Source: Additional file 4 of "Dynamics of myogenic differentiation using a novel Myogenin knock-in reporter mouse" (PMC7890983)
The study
The authors made a knock-in mouse in which the red fluorescent protein tdTomato, targeted to the nucleus, is produced from the endogenous Myogenin gene along with Myogenin protein. Myogenin is a transcription factor expressed during terminal differentiation of myoblasts. They test the reporter in embryos, regenerating adult muscle and cultured cells.

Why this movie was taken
It belongs to the live imaging of primary myoblasts in culture. Muscle stem cells from adult Tg:Pax7-nGFP; Myog-ntdTom/+ mice were sorted by GFP and cultured for 3 days before filming began. Single panel: transmitted light in grey, with tdTomato (Myogenin reporter) overlaid in red; no green channel is evident in the frames seen. The full recording took an image every 9 min for 48 h with a 20x objective; this file is a 23-frame cropped excerpt, and where it falls in the recording is not stated. No clock or scale bar is visible in the frames seen.

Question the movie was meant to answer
Do myoblasts that express Myogenin divide or not, and how do they behave over time?

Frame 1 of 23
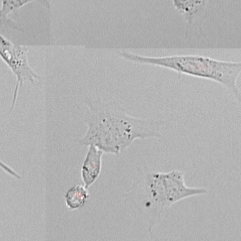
These cells are the progeny of adult muscle stem cells, activated by sorting and three days of culture and now sitting between proliferation and differentiation. Myoblasts normally multiply under Pax7 and MyoD, then switch on Myogenin, leave the cell cycle, elongate and fuse into myotubes. Here the Myogenin locus also makes nuclear tdTomato, so a lit nucleus means the gene has been transcribed; the reporter must be translated and mature, and may outlast transcription, so it lags the gene's real activity. The experiment asks whether Myogenin-positive cells can still divide.

The culture is sparse and mixed, all apparently single cells with no obvious myotube. Three cells carry faint tdTomato, suggesting early or weak Myogenin expression: a long spindle-shaped cell, a small compact spindle, and a rounded cell touching that spindle's tip, whose signal is the strongest. The two broad, flat, granular cells nearby show no detectable reporter, so they are probably undifferentiated myoblasts, though expression below detection is possible. The small spindle also contacts one of these flat cells, but contact alone does not show fusion. The rounded cell is the one to watch: it could be preparing to divide, recently divided, poorly attached or dying, and a single frame cannot separate these.

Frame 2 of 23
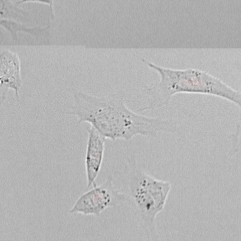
The rounded reporter-positive cell has reattached and spread into a flattened, pointed cell with thin protrusions, its tdTomato signal still in one central patch. This argues against death and against rounding to enter division, since it flattened without producing two cells here. It fits recovery from a division completed before the excerpt, when daughters rebuild adhesions and actin-driven protrusions. The small spindle, still joined to it by a thin process and carrying similarly faint reporter, could be its sister, but that division was not seen, and recovery from a loosely attached state fits equally well. Its weaker signal need not mean less Myogenin, because flattening spreads the same protein over a larger, thinner nucleus.

The spindle has lengthened while keeping contact with the flat cell. The long reporter-positive cell has broadened its front and shifted position, so weak Myogenin reporter expression is compatible with active motility. No division or fusion occurs in view.

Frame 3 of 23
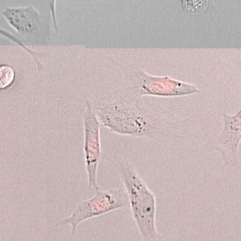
The three reporter-positive cells now have clearly marked nuclei, but this does not show differentiation advancing: tdTomato signal has jumped in cell-free areas too, so an imaging or display change has lifted weak signals into view. That lift exposes a fourth, weaker positive cell just entering at the right edge, with about half the excess of the dimmer two of the three. Reporter level is therefore graded between cells. The two granular cells still have nuclei close to their surroundings, which strengthens their reading as reporter-negative.

The upper positive cell has retracted its long tail and moved its body forward, probably by actomyosin contraction and release of rear adhesions, so Myogenin expression has not stopped migration. The small spindle and its partner have both elongated and remain joined. The lower granular cell has also become a spindle without detectable reporter, so elongation alone does not identify differentiation.

At the left edge, a flat cell has apparently been replaced by a rounded one, possibly the same cell entering mitosis. Detachment or arrival from outside remains possible. Its signal lies slightly above background, so its reporter status is uncertain. No division or fusion is visible.

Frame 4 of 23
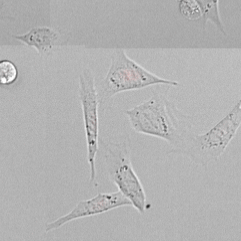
The Myogenin-positive cells are still migrating as single cells, and the joined pair has separated. The small spindle has pulled its thin rear process off its partner and moved away behind a broad, fanned front. That fits actin-driven protrusion with rear adhesions releasing, so their contact was not leading to fusion over this interval. The upper positive cell is also polarised, with a wide lamella ahead and a narrow tail behind. The partner now touches the lower granular cell, which has moved up to it. Both granular cells travel without detectable reporter, so motility does not distinguish the two states.

Nuclear tdTomato remains in the same three cells but looks much weaker. Because the background signal fell too, this is not evidence that Myogenin was switched off. The weakly positive cell that entered at the right edge has crawled further in and keeps a trace of nuclear signal that the granular cells lack, so it too probably expresses the reporter at a low level.

The rounded cell at the left edge remains round and undivided, with no distinct reporter-positive nucleus. Mitosis and detachment or death are both still possible.

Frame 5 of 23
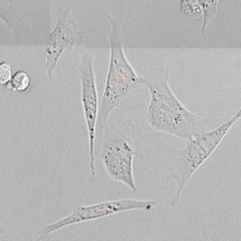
The rounded cell at the left edge has most likely just completed division: two smaller round cells now sit side by side where one larger one was, with small blebs at their junction. Halving of volume and paired rounding fit a cleavage furrow driven by an actomyosin ring, with daughters that have not yet respread. This favours mitosis over the detachment or death left open earlier, although the furrow itself was not caught and the edge cuts off one cell.

Neither daughter shows a distinct tdTomato nucleus, but both, like the mother, carry a trace of diffuse signal above that of the flat granular cells. Nuclear envelope breakdown would disperse a weak nuclear reporter, so this could be division of a weakly positive myoblast or of a negative one; their status is best judged once they flatten.

The three clearly reporter-positive cells remain undivided. The upper one has repolarised, extending a new process and touching a reporter-negative neighbour, while the small spindle advances with a trailing tail. The former partner has separated from the granular cell and stretched into a bipolar spindle, so that contact did not lead to fusion.

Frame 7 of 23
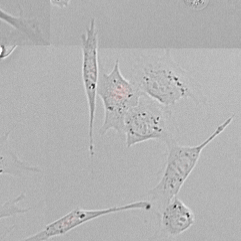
The Myogenin-positive cells are still crawling as separate, undivided cells, and the upper one has changed from a polarised migrator into a many-pointed, spread cell. It first drew its long process into a thin strand, then withdrew most of it and flattened, probably as actomyosin contraction pulled in weakly attached membrane and new adhesions formed elsewhere. A reporter-negative granular cell has crawled up against it, but their boundaries remain distinct, so this is contact, not fusion. Nuclear tdTomato is clearest in this cell, around darker spots that are probably nucleoli.

The former partner's body slides away while its tail tip stays anchored, stretching the rear into a thin process: adhesion release lags behind movement. The small spindle also advances, trailing its narrow tail.

The two round daughters at the left edge cannot be followed through respreading: only one remained at the edge, then neither was identifiable. Their Myogenin status, and hence the answer to the division question from that event, stays unresolved.

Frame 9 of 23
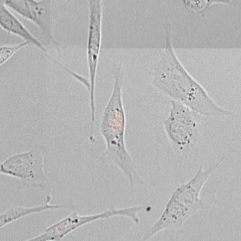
The brightest Myogenin-positive cell has broken off its contact with the reporter-negative granular cell, so that meeting did not lead to fusion. It first drew its spread edges into a few pointed processes, then became a bipolar spindle as the neighbour moved off the other way. Contact repulsion is a possible cause, but ordinary wandering would look similar. Its total nuclear tdTomato signal has risen by roughly 40% without the lit area shrinking, so a thicker nucleus in a narrower cell does not readily explain it. The other two clearly positive cells brighten as well, so part of the rise may be a shared imaging or display change, and new Myogenin expression is not shown.

Those two cells stay elongated and undivided. One glides on, drawing its tail out thin; the other has pulled its rear off a dark particle at its tip and splayed that end into a small fork, as expected when an old adhesion releases. The weakly positive spindle-shaped cell beyond the particle is also still crawling as a single cell.

Several reporter-negative cells have crawled in from the left, and one touches a positive spindle's tail. A bright rounded cell there seems to have flattened without a distinct lit nucleus, but it cannot be tied securely to the earlier daughters.

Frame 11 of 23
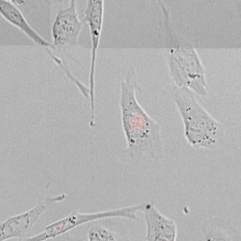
The Myogenin-positive cells remain motile and undivided. The brightest one has switched shape again: it narrowed into a spindle with long processes at both ends, then pulled both in and spread a thin, ruffled lamella to one side as its nucleus shifted that way. This probably reflects actin-driven protrusion competing with contraction to set a new front. Its nuclear tdTomato signal creeps up by about 15%, and the lower positive cell's rises too, so Myogenin reporter expression still accompanies active motility but the change cannot be credited to this cell alone.

The upper positive spindle glides on, its tail tip lagging, while a reporter-negative cell touches its side. The lower positive cell's body has stayed put, but its forked end has extended back to the dark particle, where it meets a neighbour. That end was therefore still probing, not simply releasing as I suggested. The neighbour's nucleus carries weak tdTomato, clearly above the granular cells. It is probably the weakly positive cell that had been crawling toward this spot, so this looks like continuing low expression rather than Myogenin onset.

The two granular cells press together but keep a visible boundary, so fusion is not evident.

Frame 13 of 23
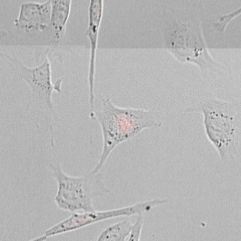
The brightest Myogenin-positive cell has abandoned the front I thought it was setting: its side lamella collapsed into pointed processes, then it respread with arms in new directions while its nucleus moved steadily the opposite way. Protrusions probably compete until some gain firm adhesion and the rest are pulled in. One arm now reaches the tail tip of the upper positive spindle, and a long process approaches a neighbouring cell, but neither meeting shows merging. Its nuclear tdTomato stays compact, with no rounding or division. The signal is up by about a quarter, but the lower positive cell's has risen nearly in proportion, so either the cells are accumulating reporter together or imaging has changed.

The lower positive cell has moved its nucleus forward and pushed a thin tip past the dark particle. A cell with at most a trace of tdTomato, which had drawn itself compact, has respread against its side, with a boundary still visible. The weakly positive neighbour seen earlier at the particle cannot be followed securely, so its later course is unknown. The upper positive spindle changed little.

The two granular cells have separated, another contact that ended without fusion.

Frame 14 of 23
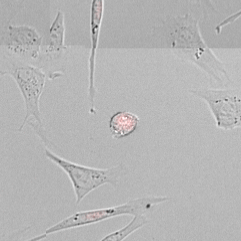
The brightest Myogenin-positive cell has probably entered mitosis. Within one frame interval it withdrew every arm, ended its contact with the upper spindle's tail tip, and rounded into a compact ball. In other dividing cells, focal adhesions are dismantled while cortical actomyosin and osmotic pressure round the cell, making room for the spindle. Its tdTomato now fills most of the rounded cell instead of a central patch, as expected if the nuclear envelope has broken down and released the reporter, although a nucleus occupying most of a contracted cell could look similar. Small blebs at one edge mean detachment or early death remains possible; two reporter-positive daughters would settle it.

The shape changes before this did not commit the cell to lasting elongation or cell-cycle exit.

The nearly unlabelled cell beside the lower positive spindle has pulled away and become polarised, so that contact ended without fusion. The spindle's nucleus has slid further forward, and the cell remains elongated and undivided.

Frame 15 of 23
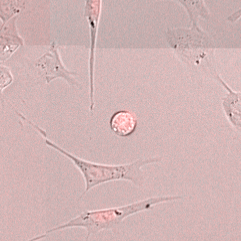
The rounded Myogenin-positive cell is probably still in mitosis, before cleavage. It has lost its blebs and tightened into a smooth sphere in the same place, which supports mitotic rounding under a taut actomyosin cortex and weakens the case for death, where blebbing would usually worsen. Its tdTomato still fills nearly the whole cell, consistent with reporter released by nuclear envelope breakdown. No furrow or second cell is visible, so division remains unproven. Background signal has risen too, so the brighter nuclei do not show increased Myogenin.

Its reporter-positive neighbours stay elongated: the lower one's nucleus has slid further forward, and the neighbour that met its front end has withdrawn from there. The cell between them is crawling past the sphere, pushing out a forked front while its rear thins into an anchored tail. Its nucleus stands clearly above background, at about 40% of the lower positive cell's excess, so it is probably a weakly Myogenin-positive cell rather than a negative one. Because the whole display has lifted, this does not date when it switched the gene on.

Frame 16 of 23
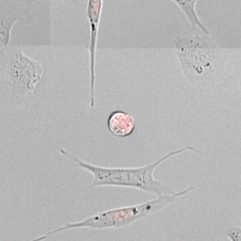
The rounded Myogenin-positive cell is probably still held before cleavage: it remains a single ball, with no furrow, for a third consecutive frame. In other mammalian cells, rounding persists while chromosomes attach to the spindle and align, so a wait of this length is unsurprising if frames are 9 min apart. Its outline is slightly less even, and tdTomato now leaves a granular rim on one side less filled. That could be organelles excluding released reporter, but an intact, off-centre nucleus remains possible, so division is still unproven.

The neighbouring, weakly positive cell has crawled past it, releasing and shortening its anchored tail while its forked front extends. One arm now meets the front of the lower positive spindle; their boundary is hard to resolve there, but the bodies remain separate, so this is contact without evidence of fusion. With background signal down, its nucleus looks faint, yet it stays above the unlabelled cells, as expected of a low reporter level near the display's lower limit.

The lower positive cell's nucleus again slides forward while its tail trails.

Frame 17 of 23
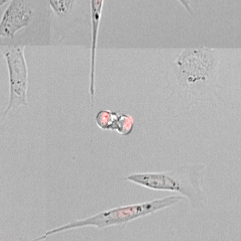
The Myogenin-positive cell has divided. Where there was one sphere, two smaller rounded cells now sit joined by a narrow, granular, blebbed waist, so an actomyosin ring has probably cleaved the cell and left the daughters still linked. Both carry tdTomato in nearly equal amounts, now gathered into compact patches rather than spread throughout. That fits nuclear envelopes re-forming around the separated chromosomes and reimporting the reporter, which would make the patches look bright without new Myogenin expression: the pair's combined signal is about that of the sphere. This settles the earlier doubt: the rounding was mitotic, not death or detachment.

A cell that had transcribed Myogenin can therefore still complete nuclear division and begin separating. Because tdTomato may persist, this does not show how much Myogenin protein was present during mitosis.

The nearby cell has pulled in its rear and long arms and now glides behind a thin fan, close to the lower spindle's tip but with a separate body. Weak tdTomato is confined to its nucleus, so it is probably a low-level Myogenin expresser that is still fully motile.

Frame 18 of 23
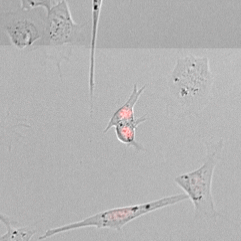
The two Myogenin-positive daughters are leaving mitosis and rebuilding their grip on the dish. One has already flattened into a pointed cell with a forked arm and a short tail. The other is still mostly rounded and has only thin processes, so the sisters are respreading at different speeds. New integrin adhesions and actin-driven protrusion probably power this, and their uneven pull may have swung the line joining the two nuclei by about 75 degrees.

Both nuclei are now rounder, separate and similarly bright, consistent with rebuilt nuclei and a roughly equal share of tdTomato. The daughters still touch across a granular zone whose boundary is hard to resolve, so final abscission is not shown, and furrow regression into one binucleate cell is not excluded. This rapid respreading resembles frame 2, modestly supporting recovery from an earlier division there.

The neighbouring cell has spread into a triangle against the lower spindle's tip, without evidence of fusion, and its nucleus still carries weak tdTomato.

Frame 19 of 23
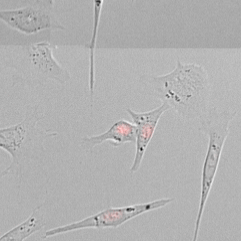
The Myogenin-positive daughters have become two separate-looking, flattened cells, which argues against the furrow regression left open earlier. Each has one tdTomato nucleus and its own outline, and they meet only along a short flank. Abscission may be complete, but a thin intercellular bridge could still be hidden there. They are polarising differently: one extends a single long process, while the other is drawn out between a broad front and a tapering tail, with one arm reaching toward the granular cell. Uneven adhesion and traction probably pull the sisters apart. The more spread daughter's nucleus looks slightly broader and fainter, as flattening would produce without unequal Myogenin inheritance.

The lower positive spindle has withdrawn its tip from the former contact and its nucleus has shifted back, so no fusion followed. The triangular neighbour probably became the elongated cell leading with a thin fan. That cell's nucleus keeps a trace of tdTomato which the granular cell lacks, supporting the match and persistent low Myogenin reporter expression.

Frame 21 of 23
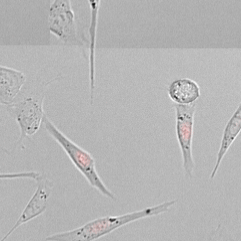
The Myogenin-positive daughters have fully separated and now migrate as independent cells. Clear substrate lies between them with no visible bridge, so abscission is very probably complete and the Myogenin-positive cell has finished division. One crawled away behind a thin ruffled lamella, then drew out into a bipolar spindle whose tip reaches a reporter-negative cell. Its sister first tucked compactly against the granular cell, then also elongated. Each keeps one tdTomato nucleus of nearly equal strength; reporter inherited from the mother could account for this without new transcription. Elongating so soon after division shows how quickly spindle shape returns, but whether these daughters will cycle again cannot be told from it.

The granular reporter-negative cell, broad and flat one frame earlier, has rounded into a sphere beside that sister. Abrupt rounding with a smooth edge suggests mitotic entry, but no furrow is visible and detachment remains possible. Their boundary stays distinct, so this is contact, not fusion.

The lower positive spindle remains undivided, its nucleus sliding further back.

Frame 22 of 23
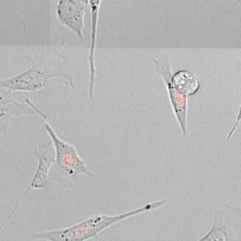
The Myogenin-positive daughters are migrating independently, and one is crawling past its rounded reporter-negative neighbour. It has pushed a thin lamella beyond the sphere and brought its body and nucleus forward, drawing its rear to a point. Its tdTomato nucleus now lies against the sphere's edge, and the two cells partly overlap. The sphere's rim remains traceable and its interior lacks detectable reporter, so the daughter is probably sliding beneath or beside it rather than fusing.

The sphere is still single and unfurrowed, compatible with mitosis before cleavage. Its altered rim contrast may mean it stands higher off the dish, so detachment remains possible.

The other daughter has widened around its nucleus and sent out short arms while keeping a long, thin process. A reporter-negative cell has crawled against its side, trailing an anchored tail, without evidence of fusion.

The lower positive spindle is probably reversing direction: its nucleus moves further from its former front, which is thinning into a tail.

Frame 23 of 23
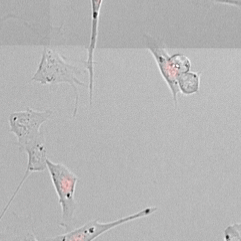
The rounded reporter-negative cell has divided, so its rounding was mitotic rather than detachment. Two smaller cells now sit against each other where one sphere was, probably cleaved by an actomyosin ring within a single frame interval. The lower one is already angular with short spikes, suggesting early reattachment, but abscission cannot be judged. The tdTomato overlapping the upper one lies over the elongated Myogenin-positive daughter's nucleus, so it probably belongs to that cell, which is still sliding past.

That daughter's sister has withdrawn its long process and shifted toward the lower positive spindle, pushing out a thin front. Its rear tip meets a reporter-negative cell that now also abuts a granular neighbour, without evidence of fusion. The lower spindle's nucleus keeps moving away from its former front, supporting reversal.

The excerpt thus shows division with and without detectable reporter. One clear positive division shows that Myogenin reporter expression does not preclude mitosis, but not how often such cells divide.

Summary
These activated muscle stem-cell progeny sit between proliferation and differentiation. Nuclear tdTomato marks cells that have transcribed Myogenin, but it lags the gene and may outlast it. If the excerpt is continuous at 9 min per frame, it spans about 3.3 h; no clock confirms this.

Reporter level is graded. Three cells are clearly positive, one seen from frame 3 to probably 11 is weakly positive, and another (about frames 13–21) probably is too; the granular cells stay at background. Through frames 1–13, positive and negative cells crawled, repeatedly changed shape and touched without visible fusion. In frame 5, a cell at the edge had probably just divided, but its reporter status was never resolved. Between frames 4 and 13 the brightest cell's displayed signal rose about 2.7-fold. The lower positive cell rose nearly in proportion, so an imaging change cannot be separated from shared accumulation. The brightest cell rounded at frame 14 (nominally about 117 min), stayed spherical through frame 16 and had cleaved by frame 17 (about 144 min). Its tdTomato spread through the sphere, then gathered almost equally into two nuclei, as expected when nuclear envelopes break down and re-form. The daughters respread in frames 18–19 and had migrated apart by frame 21. A reporter-negative cell rounded at frame 21 and had cleaved by frame 23 (about 198 min). The other clearly or weakly positive cells stayed undivided while in view.

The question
The movie clearly shows that a myoblast expressing the Myogenin reporter can divide. The mother is positive before rounding (frames 1–13), rounded in frames 14–16 and cleaved in frame 17. Two positive daughters respread in frames 18–19 and are separate by frame 21.

It answers the wider question only partly. One clear division gives no frequency, and tdTomato persistence leaves Myogenin protein level at mitosis unknown. The daughters' later fate is not followed. On behaviour, positive cells remain motile, alternate between spindle and spread shapes, and do not visibly fuse. The lack of fusion is weak evidence over so short a window: in ERK-inhibited primary mouse myoblasts, fusion follows differentiation by about 3 h (PMC10912675). The mother shows that neither earlier elongation nor reporter expression proves cell-cycle exit.

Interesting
1. The cell that divided had the strongest reporter of the positive cells in view from frame 3 onward, not the weakest. This argues, with one cell, against a simple rule that only barely positive cells divide. Confidence is low, because reporter may be inherited or long-lived. Tracking many cells with reporter level and a cell-cycle marker would test it.

2. The first joined positive pair (frames 1–4) may be sisters. One rounded cell respread rapidly, much like the later daughters. Confidence is low to moderate, since their division was not seen. Tracking earlier frames would test it.

3. The lower positive spindle's nucleus shuttled along the cell. Relative to a fixed particle on the dish it moved away until about frame 10, came back until frame 17, then moved away again as that end thinned. The movement is clear; its role in polarity reversal is a guess. It could follow reversal or help drive it. Imaging nucleus, centrosome and microtubules, then disrupting the nucleus–cytoskeleton (LINC) linkage, would separate these.

